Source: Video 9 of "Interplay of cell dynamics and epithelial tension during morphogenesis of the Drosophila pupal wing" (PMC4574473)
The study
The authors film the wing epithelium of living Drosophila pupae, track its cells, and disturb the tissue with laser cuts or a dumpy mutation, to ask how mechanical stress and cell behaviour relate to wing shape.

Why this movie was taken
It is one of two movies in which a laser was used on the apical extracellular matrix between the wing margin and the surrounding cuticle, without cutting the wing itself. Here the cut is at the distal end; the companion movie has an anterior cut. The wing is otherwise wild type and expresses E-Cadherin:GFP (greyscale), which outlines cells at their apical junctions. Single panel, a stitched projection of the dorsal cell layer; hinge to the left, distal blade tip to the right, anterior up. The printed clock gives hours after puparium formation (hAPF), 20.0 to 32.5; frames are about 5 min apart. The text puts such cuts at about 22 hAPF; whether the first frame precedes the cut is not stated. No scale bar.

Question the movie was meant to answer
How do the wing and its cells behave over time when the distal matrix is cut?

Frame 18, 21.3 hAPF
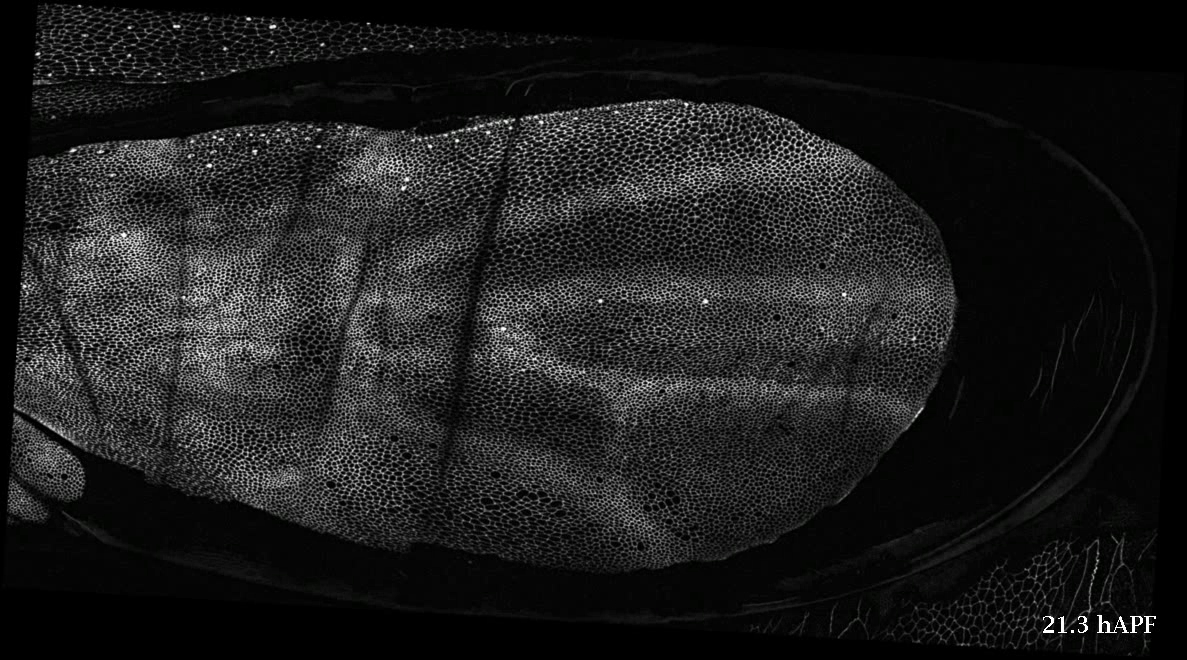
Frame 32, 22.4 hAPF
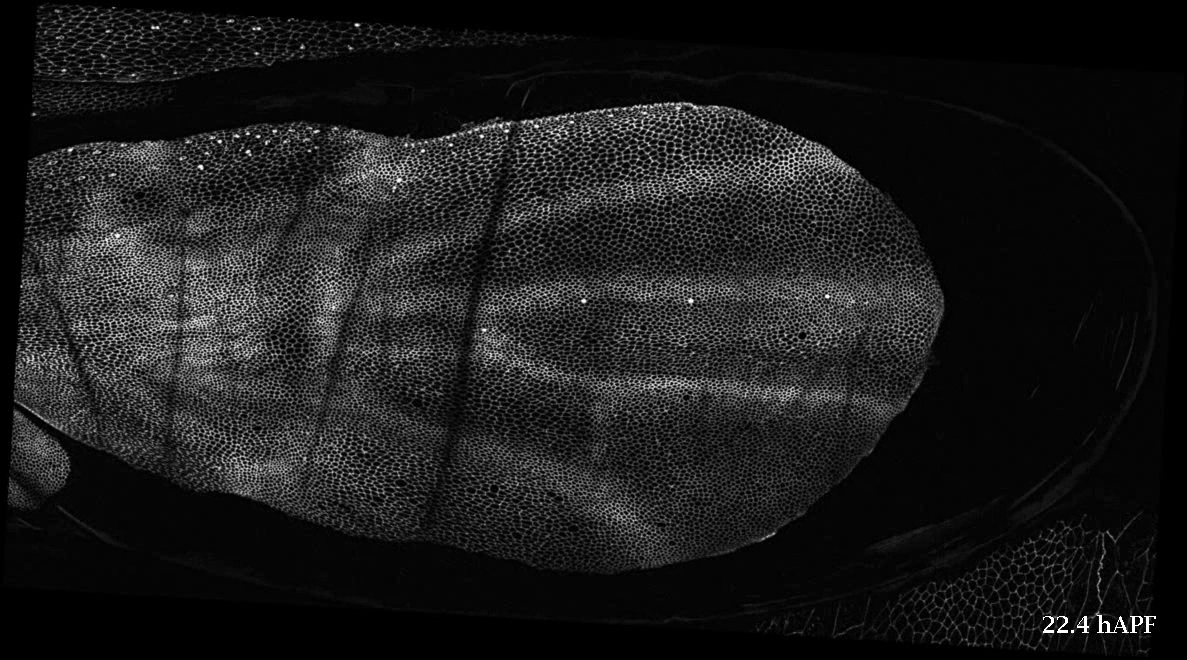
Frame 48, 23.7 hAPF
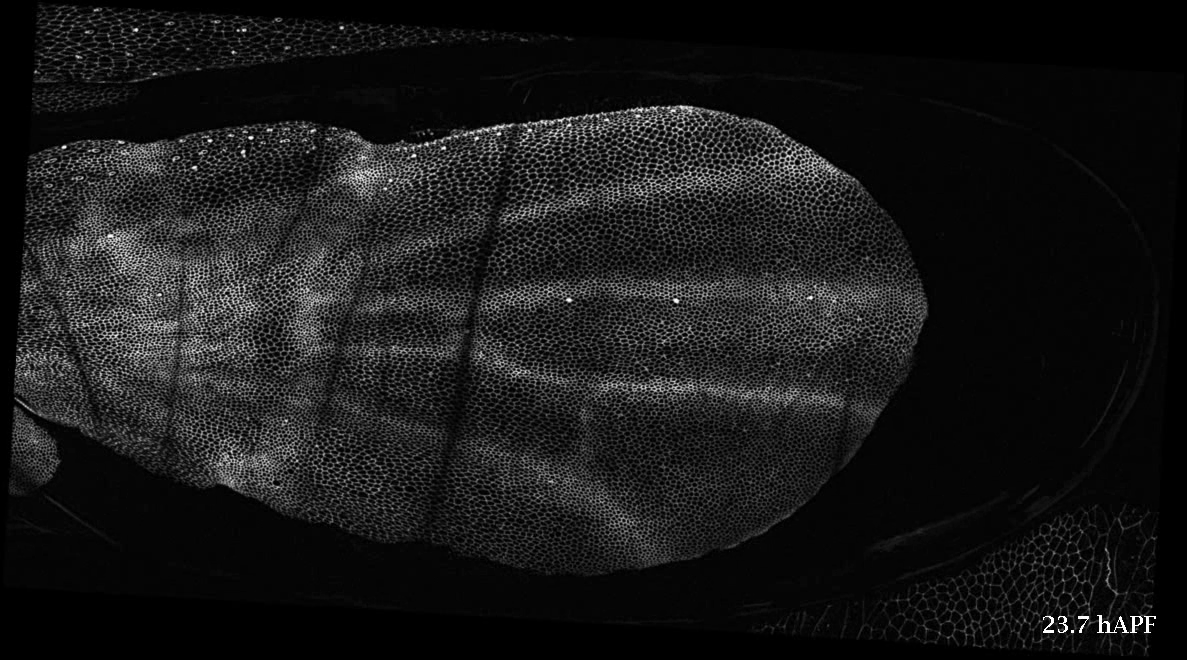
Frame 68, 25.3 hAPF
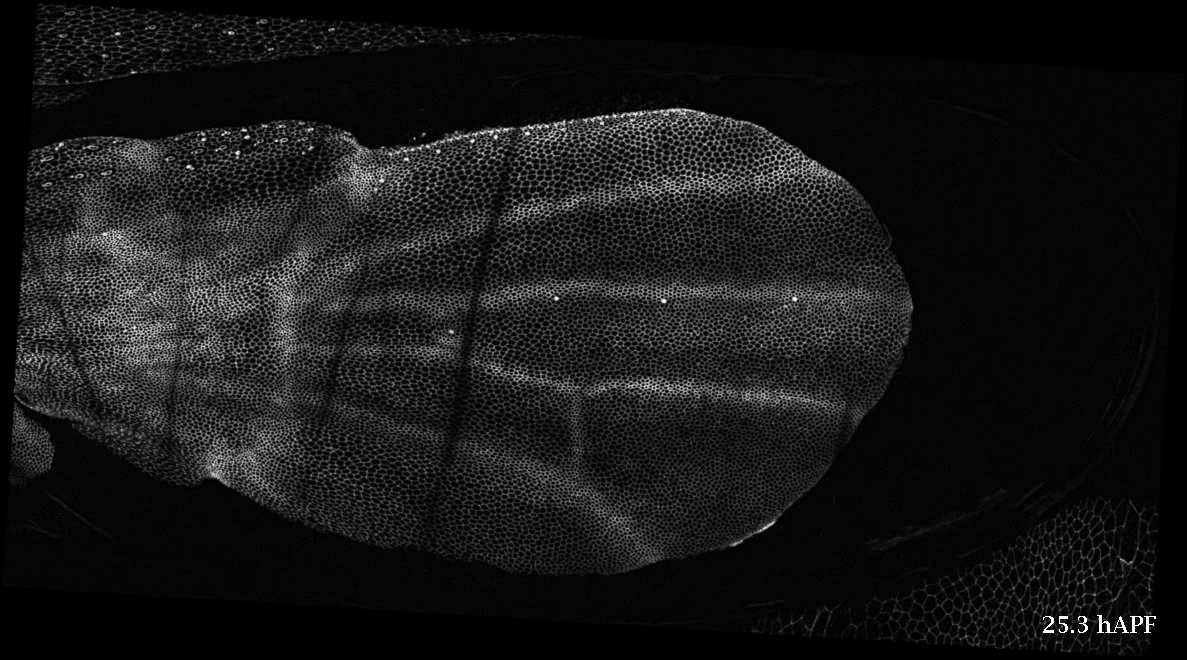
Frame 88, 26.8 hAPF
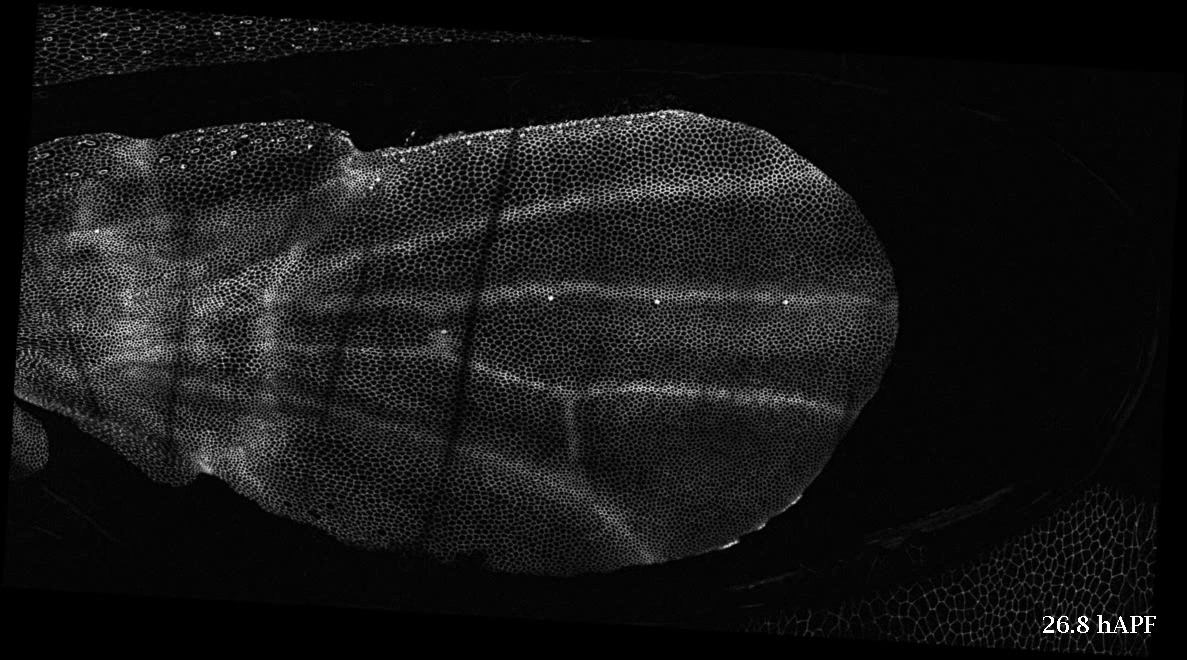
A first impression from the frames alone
Longitudinal streaks in the hinge converge into a fan around a proximal focus. Frames: fine bright and dark streaks parallel to the proximal-distal axis appear in the central hinge before the margin notches are obvious. Later the streaks converge on a compact bright area near the body, with dark rays running out into the posterior blade. Inference: the hinge may be contracting toward a local focus or pleating under anterior-posterior compression, rather than shrinking uniformly. Proximal vein trunks could account for some rays, and folds would hide area from the projection, so part of the measured hinge shortening could be out-of-plane.

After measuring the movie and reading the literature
Wing hinge shortens unevenly beneath fanning veins
In three filmed fly pupal wings, two with cut attachments and one uncut, streaks fan out from a bright patch of small cells in the hinge, and the middle of the hinge shortens unevenly, most at that patch and mainly along the wing's length rather than inward from all sides.

The hinge of the pupal wing contracts while the blade is reshaped. The first reader saw hinge streaks gather into a fan around a bright patch and suggested local contraction or pleating. What could not be tested comes first: the movie is a flat projection, there is no myosin or cutting data in the hinge, and cells there were not tracked one by one.

The fan is real at the end of the movies: streak angle changes with position in 3 of 3 measured wings (r=0.63-0.68; no shuffle of 2000 reached it). Streaks also align more over time in 3 of 3. That they converge progressively is not shown, because the correlation rises with one sampling and wanders with a finer one. The fan is in an uncut wing, an anterior cut and, by eye, a dumpy mutant, so the distal cut is not needed.

The rays are most simply ordinary anatomy. Veins can be followed by eye into the hinge, the proximal blade fans as well, and brightness follows cell packing at -0.6 to -0.7. Straight transverse dark lines are different: tissue slides beneath them, so they lie above it. I tried to find grooves by correcting brightness for cell size; the test did not separate bright from dark rays. Outlines remain visible in dark bands, while the paper's own sections show an uneven surface. Shallow relief stays possible.

The bright patch holds small cells (11 px2). In the central strip, tissue loses most area at the patch, next at the transverse band, least between, in 3 of 3 wings. Shortening is mainly along the wing; crosswise change at the patch is near zero in 2 of 3 and -0.21 in the uncut wing. The reader was thus right that shrinkage is uneven, but a radial pull is not supported. Several results limit this. The posterior hinge shrinks about as much as the band in 2 of 3 wings; the part between also shrinks in the uncut wing; boxes were chosen afterwards; and at the patch area falls 52% but median cell area only 24%, with 36% fewer counted cells. Cell loss, merging, hiding and tracking error remain possible, so active contraction is inference.

The source paper shows the fan without comment in passages read, plots local shear in one wing, and models the hinge as one rectangle. Fig 8 and some supplements were not opened. Seven searches and one paper beyond the source gave no strain map within the hinge, but Aigouy 2010 was not readable. This is a modest detail of a known process.

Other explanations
(1) Pleating as main cause, about 12%; shallow relief contributing to some rays, about 40%. For: central hinge area falls 37%, counted cells 21%, median cell 14%, so some area could be hidden; the paper's sections show the dorsal surface is not flat. AP narrowing in the posterior rays is -0.13 main and -0.22 WT. Against: +0.02 in the anterior cut; outlines are visible inside dark bands. The brightness test fails to separate rays: the box for dark ray A is brighter (35.4) than the bright-ray box (31.7), dark ray B is 30.2, and brightness times root area is 163, 128 and 127; the whole posterior area is dim compared with the focus (316) and between (223), so fixed boxes give no evidence for grooves. (2) Radial pull to a point, about 8%: AP strain at the focus near zero in 2 of 3 wings; the WT value -0.21 goes partly the other way. (3) Overlying cuticle relief, about 5%: accounts for the static transverse lines, not the fan. (4) Effect of the distal cut, about 2%: the fan is in an uncut wing.

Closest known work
Nearest opened: PMC4574473 (source; passages and figures). Same wings and hinge contraction; it averages the hinge, and the passages read do not map shortening within it. What is left as new is only the unequal shortening along the central hinge, in 3 wings. PMC7617321 (opened, hinge passages): hinge contraction tenses the blade along PD; passages returned cover the blade, not strain inside the hinge. Abstract openings only: PMC11806038 (tissue stress and polarity in pupal wing), PMC10843330 (later pupal wing mechanics study), PMC3669132 (hinge development and disc folds). Aigouy et al. 2010 is cited by the source; not found in the open set and not read, so it may already show this.

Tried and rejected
Convergence-point fit alone: biased to the box centre, so angle-position shuffles were added (20, 33). A rising fan correlation: dropped, since it depends on sampling (20 against 33). Ray brightness corrected for cell size as evidence of grooves: dropped, boxes do not separate bright and dark rays (34). Cell counts as proof of folding: segmentation at about 11 px2 merges cells. Landmarks: dot A matched within 3 px; dot B within 3 px except frame 80 (tracked x 143, read as 130, where a second dot may have been read); posterior notch off by up to 10 px, so strain there and at the image edge is not used (15). Dumpy wing: by eye only.

